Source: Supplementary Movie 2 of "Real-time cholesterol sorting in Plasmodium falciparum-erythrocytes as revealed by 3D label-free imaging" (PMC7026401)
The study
The authors use label-free holotomography, which reconstructs the 3D refractive index (RI) of living cells, to study cholesterol and membranes in human erythrocytes infected with the malaria parasite Plasmodium falciparum (3D7 strain).

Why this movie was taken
It appears to be the long time-lapse of infected erythrocytes without drug; the paper cites it for trophozoite to schizont stages. The caption gives only the movie number, so the exact condition is inferred from the text. There is no stain: colours are RI ranges. The authors assign red to the outer leaflet of the erythrocyte membrane, yellow to the inner leaflet (taken as cholesterol-containing), blue to membrane cytoskeleton or protein complexes, and pink-orange (highest RI) to parasite nuclei. RI ranges overlap, so colour alone does not prove identity. Single 3D-rendered panel with an axis marker; the printed clock runs from 0 to about 24.5 h, about 10 min per time point. No scale bar is visible in the frames shown.

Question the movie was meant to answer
How do the parasite, the erythrocyte membrane and any structures in the erythrocyte cytosol change, if at all, over time in living infected cells?

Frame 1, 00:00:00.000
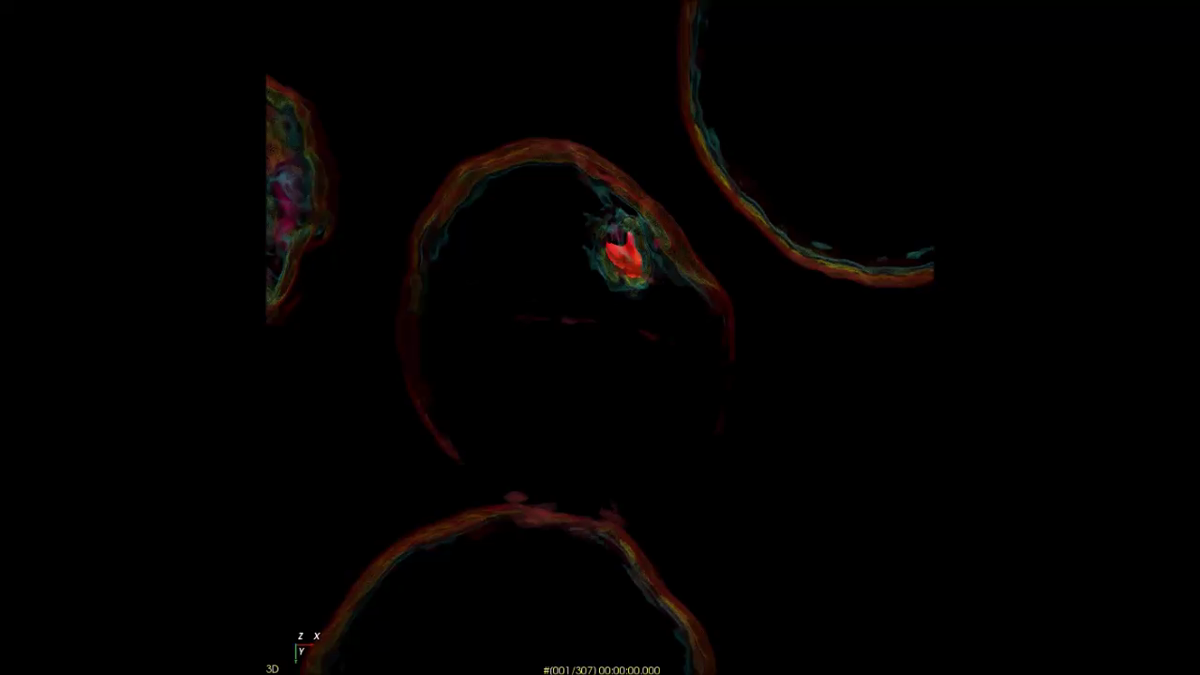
A mature human erythrocyte has no nucleus or organelles and cannot make new proteins or lipids, so a Plasmodium falciparum parasite inside it has to bring its own machinery. The parasite grows inside a parasitophorous vacuole. From other work, it digests haemoglobin into haemozoin crystals, takes lipids, including cholesterol, from its host, and exports proteins through the cytosol via membrane structures such as Maurer's clefts, remodelling the host membrane and cytoskeleton. Over about 48 h it passes from ring to trophozoite to multinucleate schizont. This movie follows refractive index to ask which of these changes can be seen in a living cell.

At the start, the central erythrocyte holds one small, compact parasite close to its membrane, probably a young trophozoite. Its very dense core, which the authors assign to nucleus but which could include haemozoin, sits within a ragged shell of membrane- and protein-range material. The host cytosol is otherwise nearly clear, apart from a few faint streaks; it is full of haemoglobin, which is probably left out of the rendered ranges. The host's membrane layers are distinct beside the parasite and fade on the far side, more likely a rendering limit than a breach. Two neighbours show no parasite in view; a third, cut off by the field edge, has complex contents and may be infected.

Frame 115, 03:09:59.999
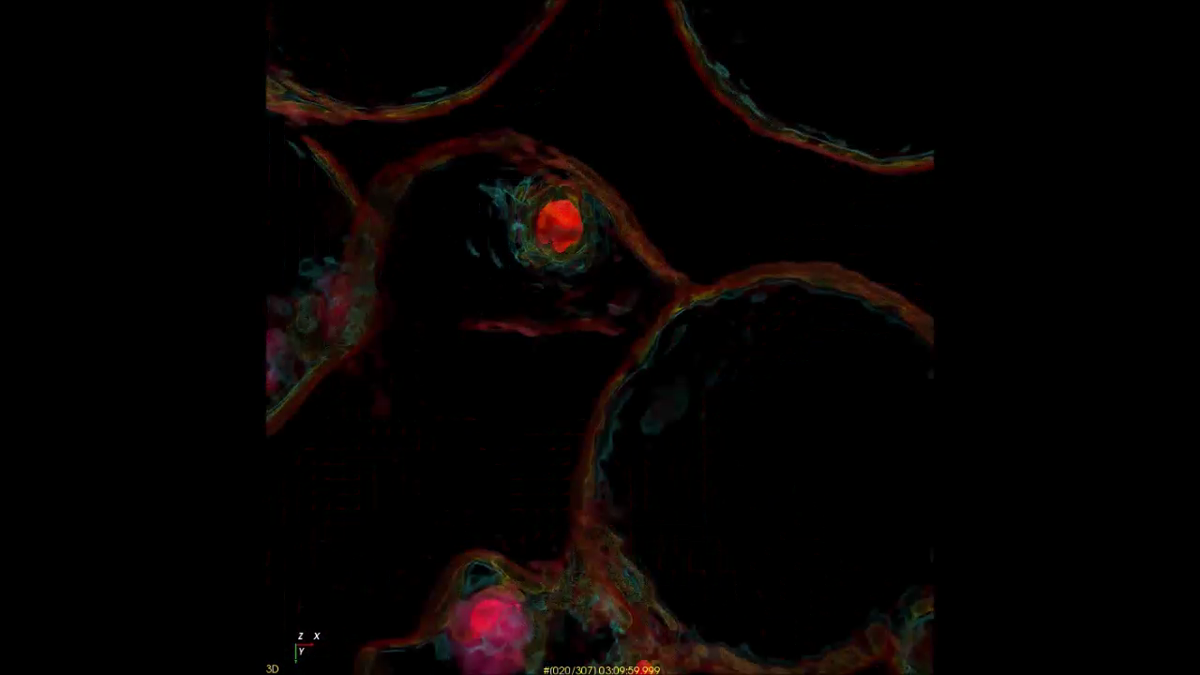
The parasite appears to be consolidating as a trophozoite. Its dense core begins notched, is elongated through the first hour and a half, then is mostly rounded from about two hours, somewhat larger than at the start and still single, with no sign of nuclear division. Much of the gain comes in the first twenty minutes, so turning probably adds to growth. The shell around it becomes fuller and more concentric, consistent with growth of the parasite and its vacuole.

Membrane- and protein-range material now extends from the shell into the host cytosol, and a few detached pieces lie beyond it. These could be tubulovesicular extensions or Maurer's clefts, through which exported proteins are known to pass, but refractive index cannot identify them.

The host's outline changes most. Nearly all of it can be traced from about 0:30 to 2:10, but now the half away from the parasite is lost from view, leaving a dome whose base lies along the cytosolic streak. Uninfected neighbours keep closed, layered outlines meanwhile, so the fading belongs to this cell. In other work, infected erythrocytes lose haemoglobin and refractive index as the parasite matures (PMC2582953, PMC8889714), which would fade the edge; tilt is also possible, and rupture is not shown.

Loose neighbours drift through and finally press against the host. Several carry dense cores, so other cells are probably infected too.

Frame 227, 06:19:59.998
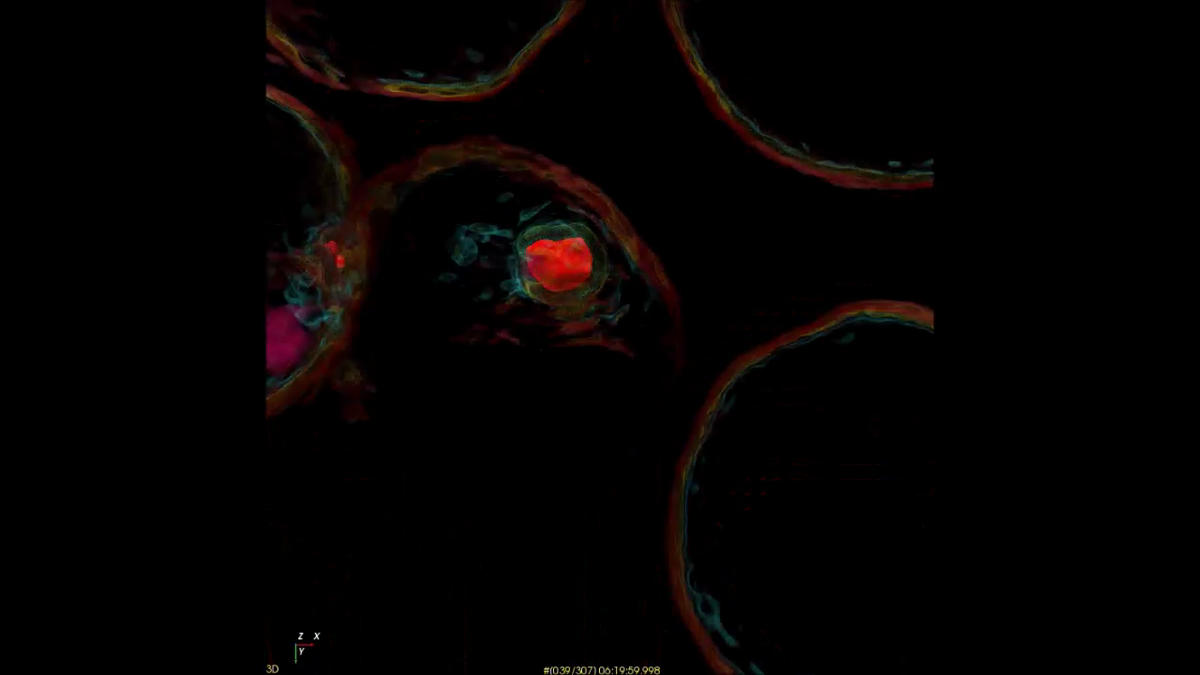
The trophozoite is growing and probably feeding: its dense core widens by roughly a third, mostly within the first hour, and then changes shape without separating into parts. The notch in it now could be an early nuclear lobe, but haemozoin building up as haemoglobin is digested would also give a larger, irregular dense mass. Around it, the ragged shell settles into a smoother, closed envelope, consistent with parasite and vacuole membranes lying close together.

In the host cytosol, material on the parasite's inward side keeps rearranging. A small ring-like body lies free at 3:40, other pieces appear in new places later, and a loose cluster remains now. Mobile vesicles or tubules would fit; Maurer's clefts fit less well in a trophozoite, because in other work they become stationary at about 22 h after invasion (PMC13259744). Single pieces cannot be tracked at this spacing. The streak breaks up in places but keeps its position within the cell, so it is probably a real boundary, such as a crease or the edge of the dimple.

Contact with uninfected cells is brief, whereas a neighbour on the far flank, with dense contents at some time points, touches the host again and again, either by crowding or by weak adhesion. Only the host's dome is in view; the half beyond the streak has not returned.

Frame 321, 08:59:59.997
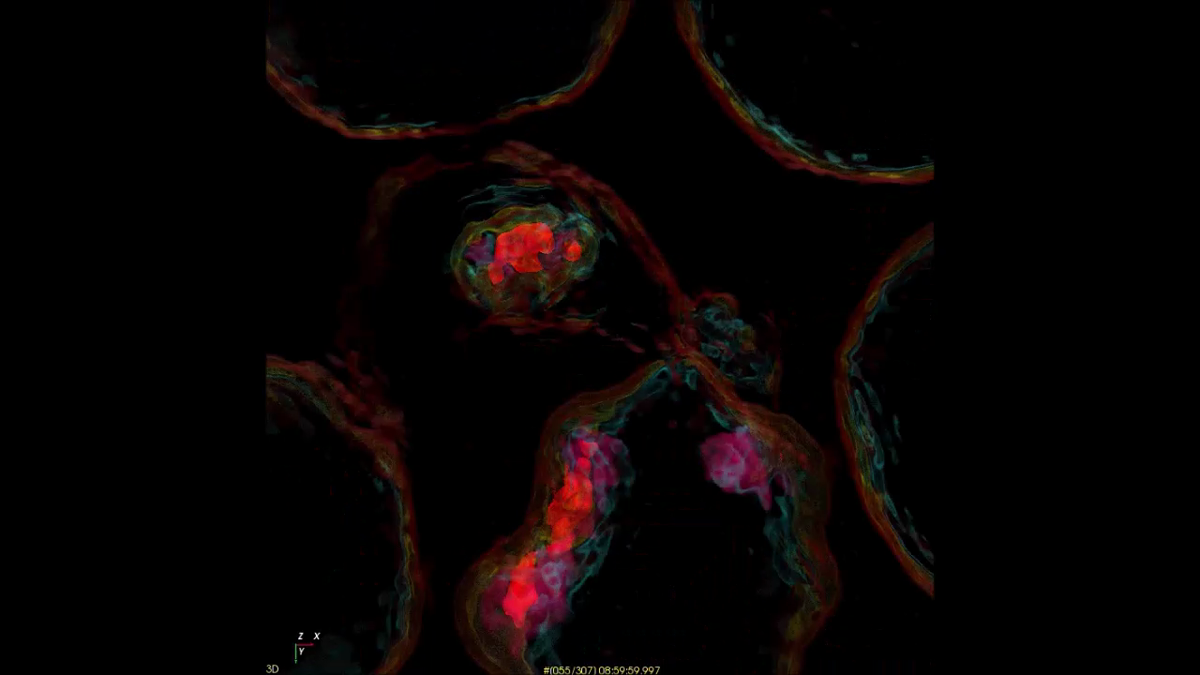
The trophozoite is enlarging and becoming internally more complex, probably as it feeds and builds its own cytoplasm. Its dense core stays compact until about 7:10, turns knobbly by 7:40, and by 8:30 has a small separate dense body beside it. Now the core is deeply lobed, with less dense material on both sides, inside an envelope over one and a half times its earlier width, most of that gain coming after 8:00. The lobes could mean that nuclear division is starting, but clumped haemozoin in a food vacuole fits as well, and rotation may add to the change.

The loose cytosolic cluster draws close to the parasite and is no longer distinct, so it may have been engulfed by the expanding envelope or joined to it.

The dome's far flank becomes traceable as the neighbour there moves off, but the half of the host beyond the streak stays out of view, while uninfected outlines remain closed. Falling haemoglobin in the host would reduce its contrast in this way; a tilted or shrunken cell is not excluded. A buckled neighbour with extensive dense contents, probably a more advanced infection, drifts up to the corner where the dome meets its base, along with a small body that could be cell debris.

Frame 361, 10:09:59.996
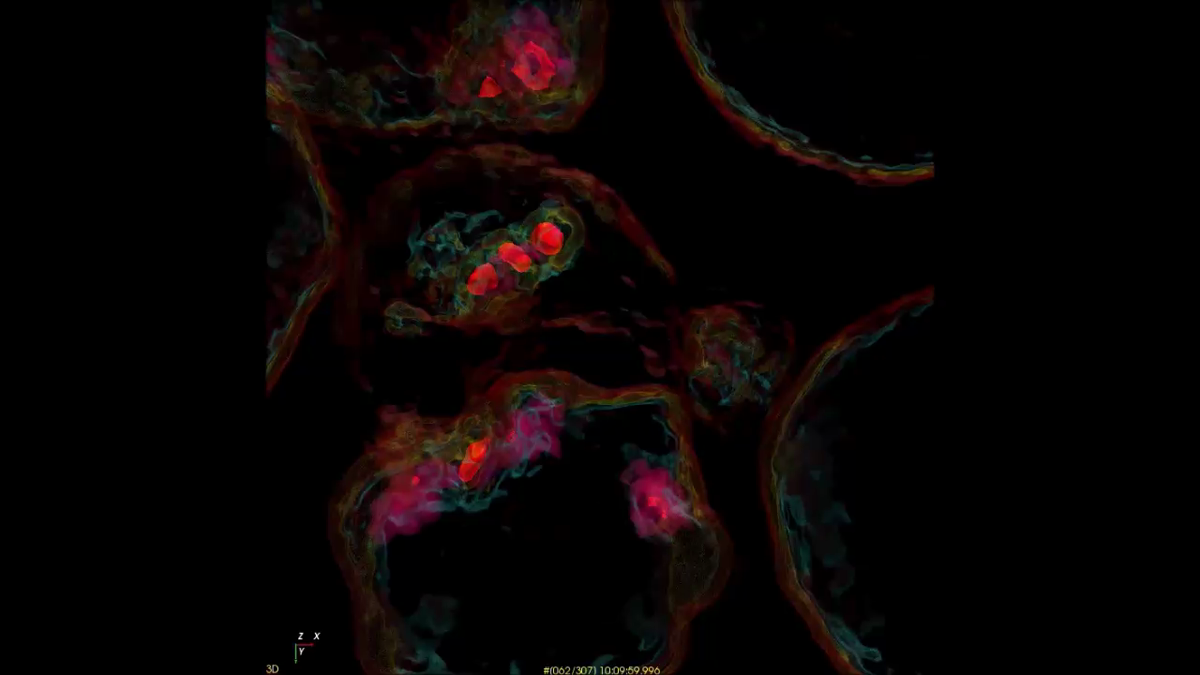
The parasite may be entering schizogony, because its lobed core has drawn out into three dense bodies in a row. The core stretches from about 9:10 with a rounded body at one end. That body is separated by a gap at 9:30 and 9:40, touches a beaded chain at 9:50, is clear again at 10:00, and only now does the rest also split in two. Haemozoin usually gathers into one clump, so a row of bodies leans toward nuclei. In *P. falciparum*, nuclei divide asynchronously inside a shared cytoplasm (PMC9980825), so three would be a plausible count. However, the dense material totals less than at 9:00, and the end gap has already closed and reopened within minutes, so viewing angle and the density threshold contribute. No daughter cells are visible.

The envelope has lengthened along the row and wraps one end body closely. Protein-range material spreads as a loose mesh on the other side, and a small ringed body now projects into the host cytosol, perhaps a vesicle or tubule of the export network.

The host's dome shows no rupture. The buckled neighbour's dense signal rises and falls between time points, so its decline is not evidence of parasite loss. Another cell with a dense-cored parasite drifts in.

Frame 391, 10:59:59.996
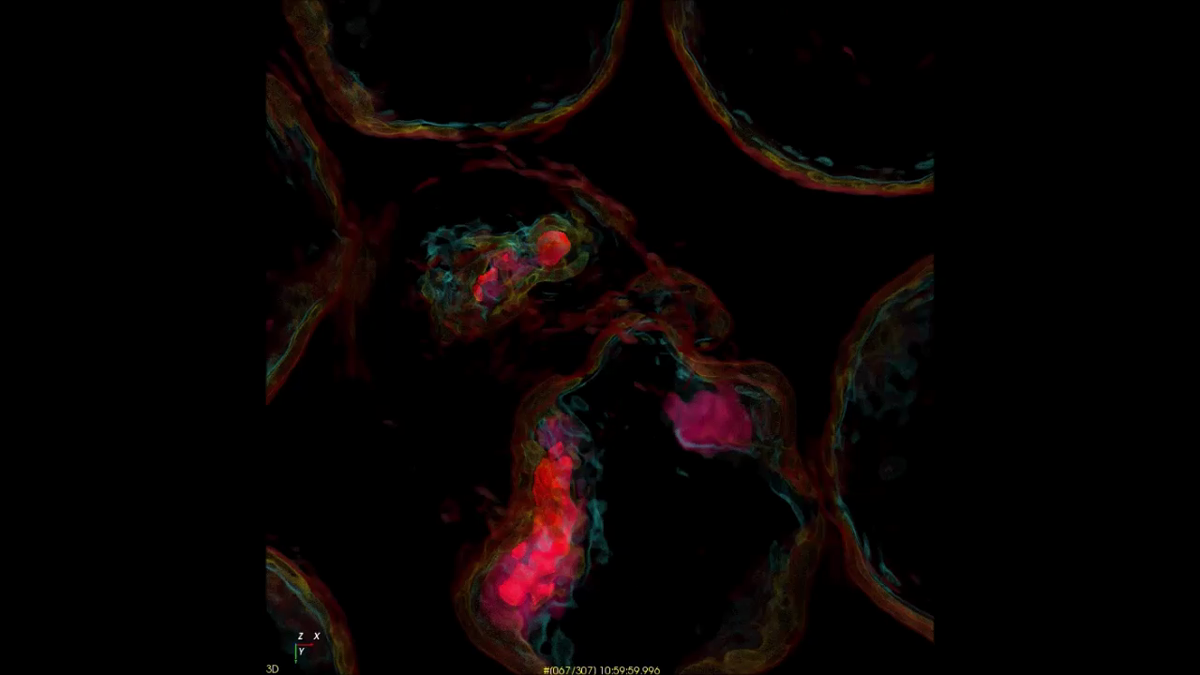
The parasite's dense interior is still reorganising, and the three-body count from the last note does not hold. By 10:20 two of the bodies read as one mass, at 10:50 they appear as small fragments in a row, and now there is one rounded end body beside a broken, less dense patch. Completed nuclei would not be expected to fuse back, so changing orientation or material near the density threshold probably shaped that row; schizogony remains possible but unproven. The end body stays distinct, and the envelope wraps it at most time points, so it may be a separate compartment, either a nucleus or a haemozoin-filled food vacuole.

The ringed cytosolic projection is gone by 10:20, suggesting a mobile structure or one that left the rendered view.

In the buckled neighbour, very dense material spreads into a long lobed band against the membrane, while a separate mass persists across the cell. This fits a large advanced parasite or multiple infection, although cell rotation could account for some of the gain. Its peaked edge now presses toward the host, with the small body flattened between them.

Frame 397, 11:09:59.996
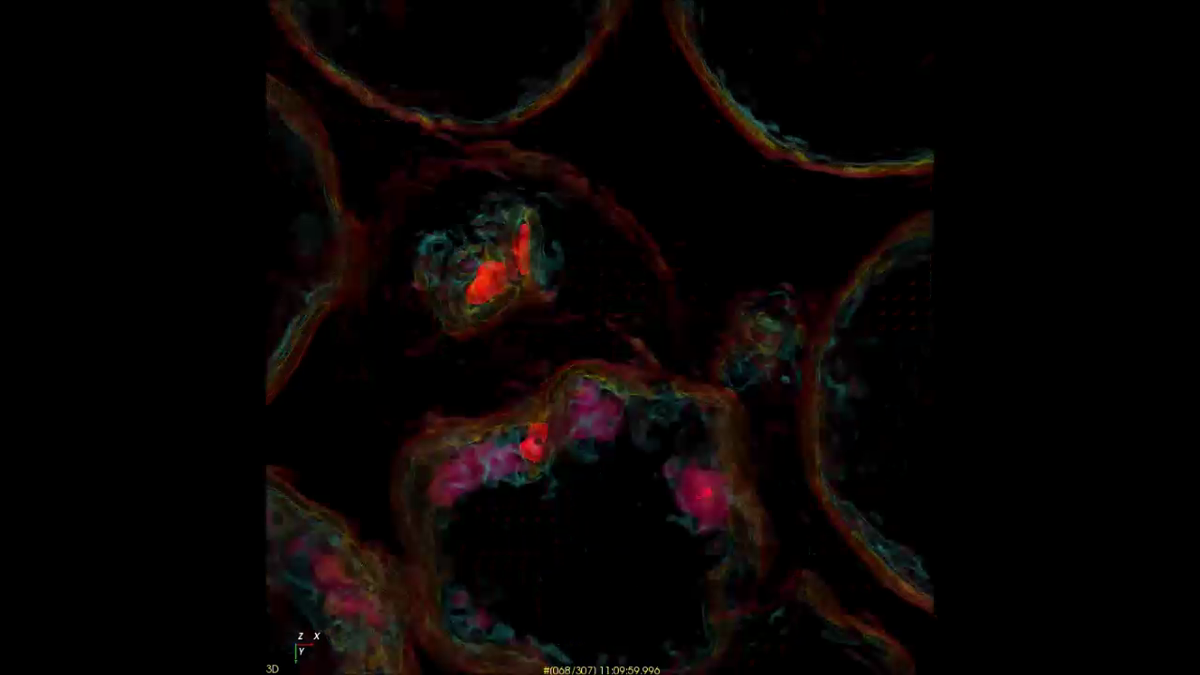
Most of this change is probably cells turning and shifting, because ten minutes is too short for so much parasite remodelling. The buckled neighbour's dense band now lies along the edge facing the host and its separate mass is farther down the opposite side, as if the cell had turned in place. This closely matches its appearance at 10:10, so it probably rocks between two positions, and its contents have not been rebuilt. The very dense signal has shrunk to a small body between less dense patches. Its earlier spread therefore need not have been growth, and multiple parasites or one lobed parasite remain possible.

In the host, the rounded end body now appears as a narrow bar while the broken patch reads as one solid mass. A flattened body seen edge-on would explain the bar. Two dense compartments persist within the envelope, but this does not establish nuclear division.

The neighbour's peak is gone and the host's nearby membrane forms a smoother arc. A released, elastic membrane would do this, but the change of pose could equally have turned the peak out of view. The small body is no longer squeezed between the two cells. A partly visible cell now shows dense contents, probably another infection.

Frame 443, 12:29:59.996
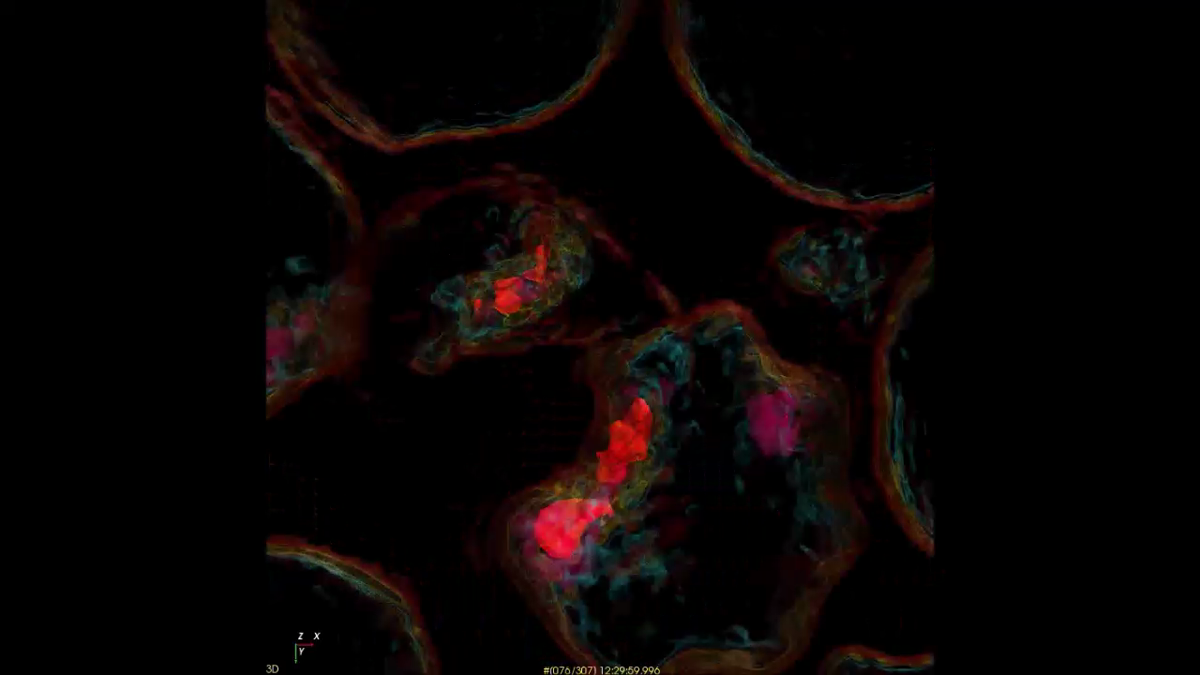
The host's parasite keeps one lobed dense interior rather than a stable set of nuclei. Its two dense bodies join by 11:20, form a bridged pair at 11:50, and now look like an uneven chain with small fragments. My earlier claim that two compartments persist therefore does not hold. Orientation and the density threshold could produce these shifts, so nuclear division stays unproven. The surrounding membrane-range envelope becomes fuller and longer, with a blunt extension persisting from about 11:50, consistent with trophozoite growth.

The infected neighbour keeps a dense band along one flank and a separate mass opposite, favouring two parasites, though one lobed parasite remains possible. Its very dense signal nearly vanishes from the band at 12:10, then is extensive now, too erratic to measure growth.

The neighbour's membrane draws to a point where it meets the small body at 11:20 and 12:10, but is rounded and separated at 12:00. This suggests brief contact, perhaps weak adhesion, and a still deformable membrane; it now touches the host.

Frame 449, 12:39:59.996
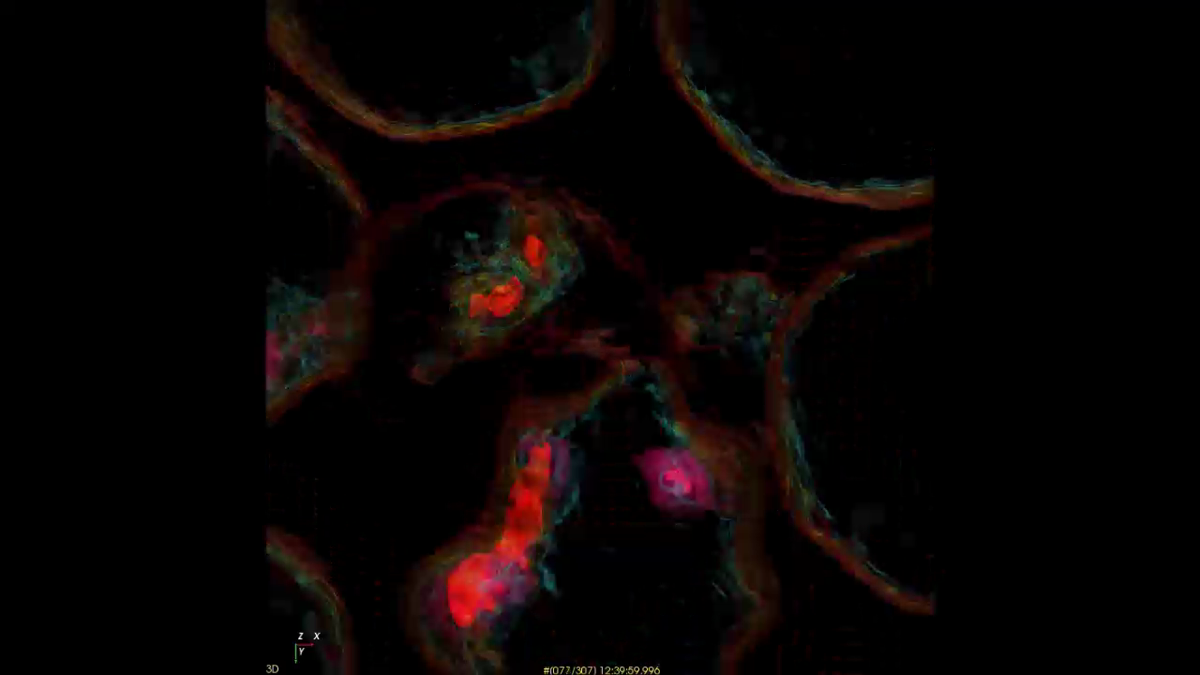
The infected neighbour has gone back to nearly the place and peaked shape it held at 12:20, so the view at 12:30 was a brief excursion and not a step in a steady slide. Its dense band and opposite mass move by nearly the same distance in the same direction, so both probably travel inside one cell that has turned little. Its peak again ends near the host's lower membrane, which could be a weak adhesive tether or squeezing by the crowd. An uninfected cell moves in from the far side, and the small body now sits between it and the host.

Inside the neighbour, the band's two portions join into one beaded column, and the opposite mass gains a small ring-like dense centre. This favours two parasites slightly, but one lobed parasite is not excluded. Much of the protein-range material between them is no longer visible, more likely from a changed height or tilt than loss within ten minutes.

The host parasite's uneven chain now reads as two dense bodies with a clear gap, inside a persisting envelope. Since similar gaps have closed before, this is not yet evidence of nuclear division.

